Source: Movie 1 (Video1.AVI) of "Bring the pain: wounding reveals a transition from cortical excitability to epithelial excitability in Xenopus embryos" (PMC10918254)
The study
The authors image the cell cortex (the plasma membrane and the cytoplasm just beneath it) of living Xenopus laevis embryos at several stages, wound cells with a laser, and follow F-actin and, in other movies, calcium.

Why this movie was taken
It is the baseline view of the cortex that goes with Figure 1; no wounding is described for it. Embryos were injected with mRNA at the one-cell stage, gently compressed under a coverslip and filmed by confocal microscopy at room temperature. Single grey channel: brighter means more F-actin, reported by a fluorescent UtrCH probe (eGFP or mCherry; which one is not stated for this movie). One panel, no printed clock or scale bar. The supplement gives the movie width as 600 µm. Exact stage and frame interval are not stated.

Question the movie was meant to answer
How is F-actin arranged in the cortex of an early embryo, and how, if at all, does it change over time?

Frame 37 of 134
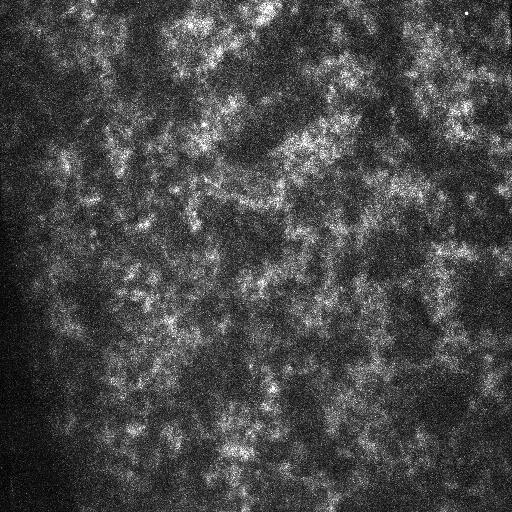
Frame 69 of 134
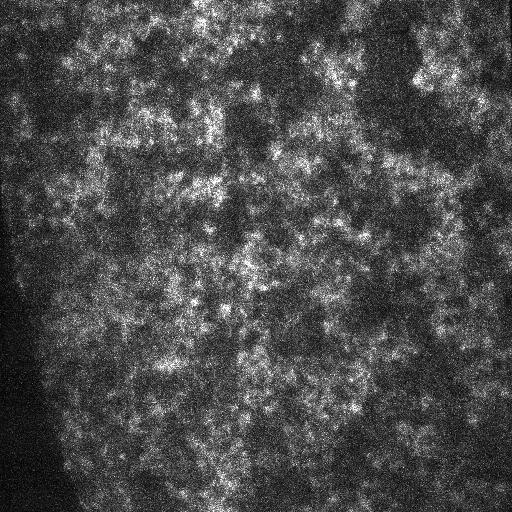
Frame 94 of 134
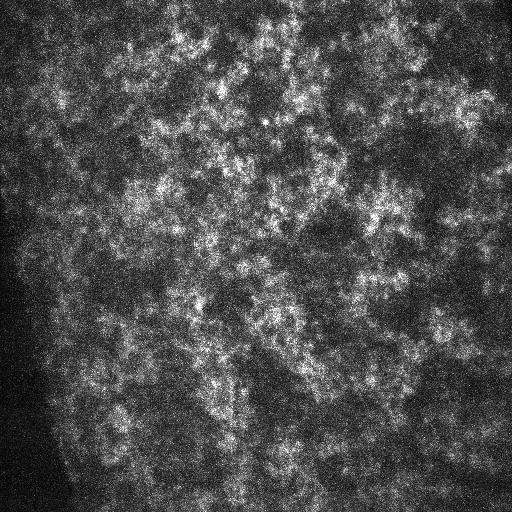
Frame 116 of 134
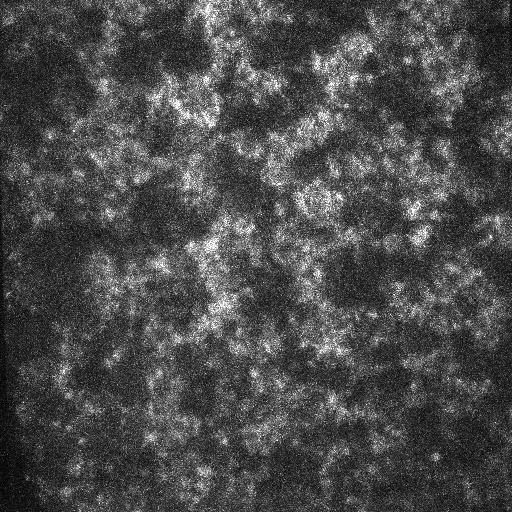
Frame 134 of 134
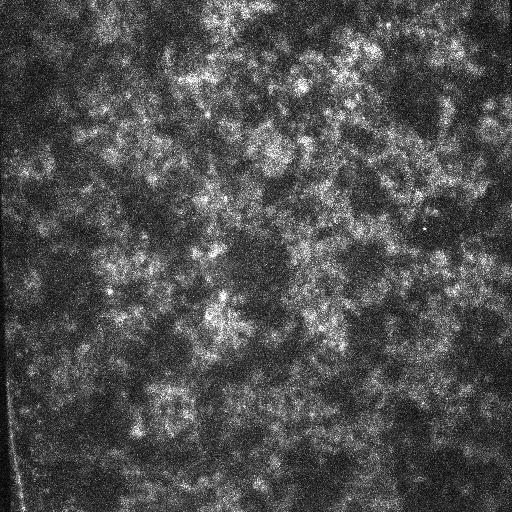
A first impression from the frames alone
The centre of a rounded patch is last to gain F-actin and first to lose it. Seen: the patch fills from its edge inward to about frame 116. By frame 118 it is a ring with a dimmer centre, and it then disperses. An inward-travelling assembly zone with a fixed lifetime should leave the centre last to empty. Instead the centre has the shortest F-actin-rich phase. Inference: the centre may peak lower, disassemble sooner (for example through stronger F-actin-dependent inhibition where fronts meet), or be pulled outward by contraction of the rim. It is a single clear example and the signal is noisy.

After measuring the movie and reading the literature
Late-arriving spots are not first to empty
One actin patch in a frog embryo briefly looks like a ring with a dim centre, but in this movie only 1 of 172 spots that filled last as waves closed in emptied before its surroundings, so the patch does not show a rule.

What cannot be tested comes first: the cause. The movie has no Rho or myosin probe, and local flow cannot be separated here from wave motion.

The cortex of the early frog embryo is crossed by F-actin waves about every 15 frames, roughly 90 s. The first reader saw a rounded patch fill from its edge, become a ring and disperse, and concluded that its centre was last to gain F-actin and first to lose it. If waves close inward and each point keeps its actin for a fixed time, the centre should be last to empty.

The ring is real. In frames 117-119 the middle is dimmer than its surroundings, by up to 17 grey levels, and neither drift nor repeated frames explain it.

The timing supports the claim only weakly. The centre rises late, near frame 112, against 109 at the outer rim. It falls near 118.7: 0.3-0.7 frame before the adjacent rings, but about 3 frames after the outer rim. Its bright phase is up to 1 frame shorter than the near rim's, yet moving the chosen centre about 4 px removes that gap in pixel medians. The patch is not closed either. Its southern side brightens last, and the last-filled point found near by, about 23 px south, empties 2.7 frames after its surroundings.

The reader asked for other closing patches. Of 172 points where F-actin arrived later than all around, 1 emptied before its surroundings, by a negligible margin. At a finer scale about 3% did, and in Movie 3 before wounding 0 of 13. Dim-centred rings were no commoner in fading than in filling. The generalisation is refuted for these two movies; the single ring is best read, by inference, as wave geometry plus uneven brightness. Scrambled data also mostly leave late where they arrive late (90-98%), so this result carries no mechanism.

One part of the idea has a trace of support. The centre is shorter-lived at 161 of 172 closing points, but picking late-rising points produces as much in scrambled data. With a less biased choice, 108 of 145 late points are shorter, by 0.3 frame on average (interval 0.15-0.44), where scrambled data gave 0.2-0.3 frame longer. This is a few seconds in one embryo, and choosing points by departure reverses its sign. It resembles heart tissue, where action potentials shorten at collisions.

The source paper reports annihilation on collision but, in what I read and in Figure 1, no duration there. The 2015 paper it cites could not be opened.

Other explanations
1. The centre is switched off early where fronts meet. For: shorter core here; shorter core at 161 of 172 closing points. Against: 1 of 172 empties first; in the patch the gap depends on a 4 px choice of centre; selection by late arrival gives -0.75 frame in the movie but -0.93, -0.76, -0.91 in three surrogates. About 8% as a strong form for this patch.
2. The centre peaks lower. For: core 130 against 142 at 12-18 px here. Against: only 70 of 172 closing points have a dimmer core, and the mean core is 3.6 grey levels brighter. Possible here, not general.
3. Rim contraction pulls the centre outward. Untested: wave motion would confound flow tracking and there is no myosin channel; whole-field drift is under 0.3 px per frame. About 5%.
4. Noise, drift or focus. Unlikely for the ring, seen in three frames; likely for the duration gap.

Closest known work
Nearest for the system: PMC10918254 (source, opened): same movie; F-actin waves annihilate on collision; no duration measured.
Nearest for the effect: PMC3792354 (opened at passages): in rat heart, action potentials are longest at the pacing site and shorter at wave-front collisions. Same kind of effect as the weak trend in novel_case; differs in being electrical and in another tissue.
PMC9206115 (opened at passages): excitable Rho/F-actin waves, delayed negative feedback, pairwise annihilation of phase defects; no F-actin duration at collisions in those passages.
PMC4905281 and PMC8484676 (opened, searched for collision terms): nothing found on it.
Bement et al. 2015, cited by the source for annihilation: not openable.
Left as new: at most a half-frame duration trend for F-actin; not the reader's claim.

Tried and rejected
Moving the patch centre 3-5 px: the duration gap comes and goes. Selecting closing points by arrival: biased to short cores, as surrogates show. Selecting by departure: bias flips. Rings during fading: not enriched. Movie 2: too coarse. Movies 4-6 are later-stage wounding or calcium and were not opened.

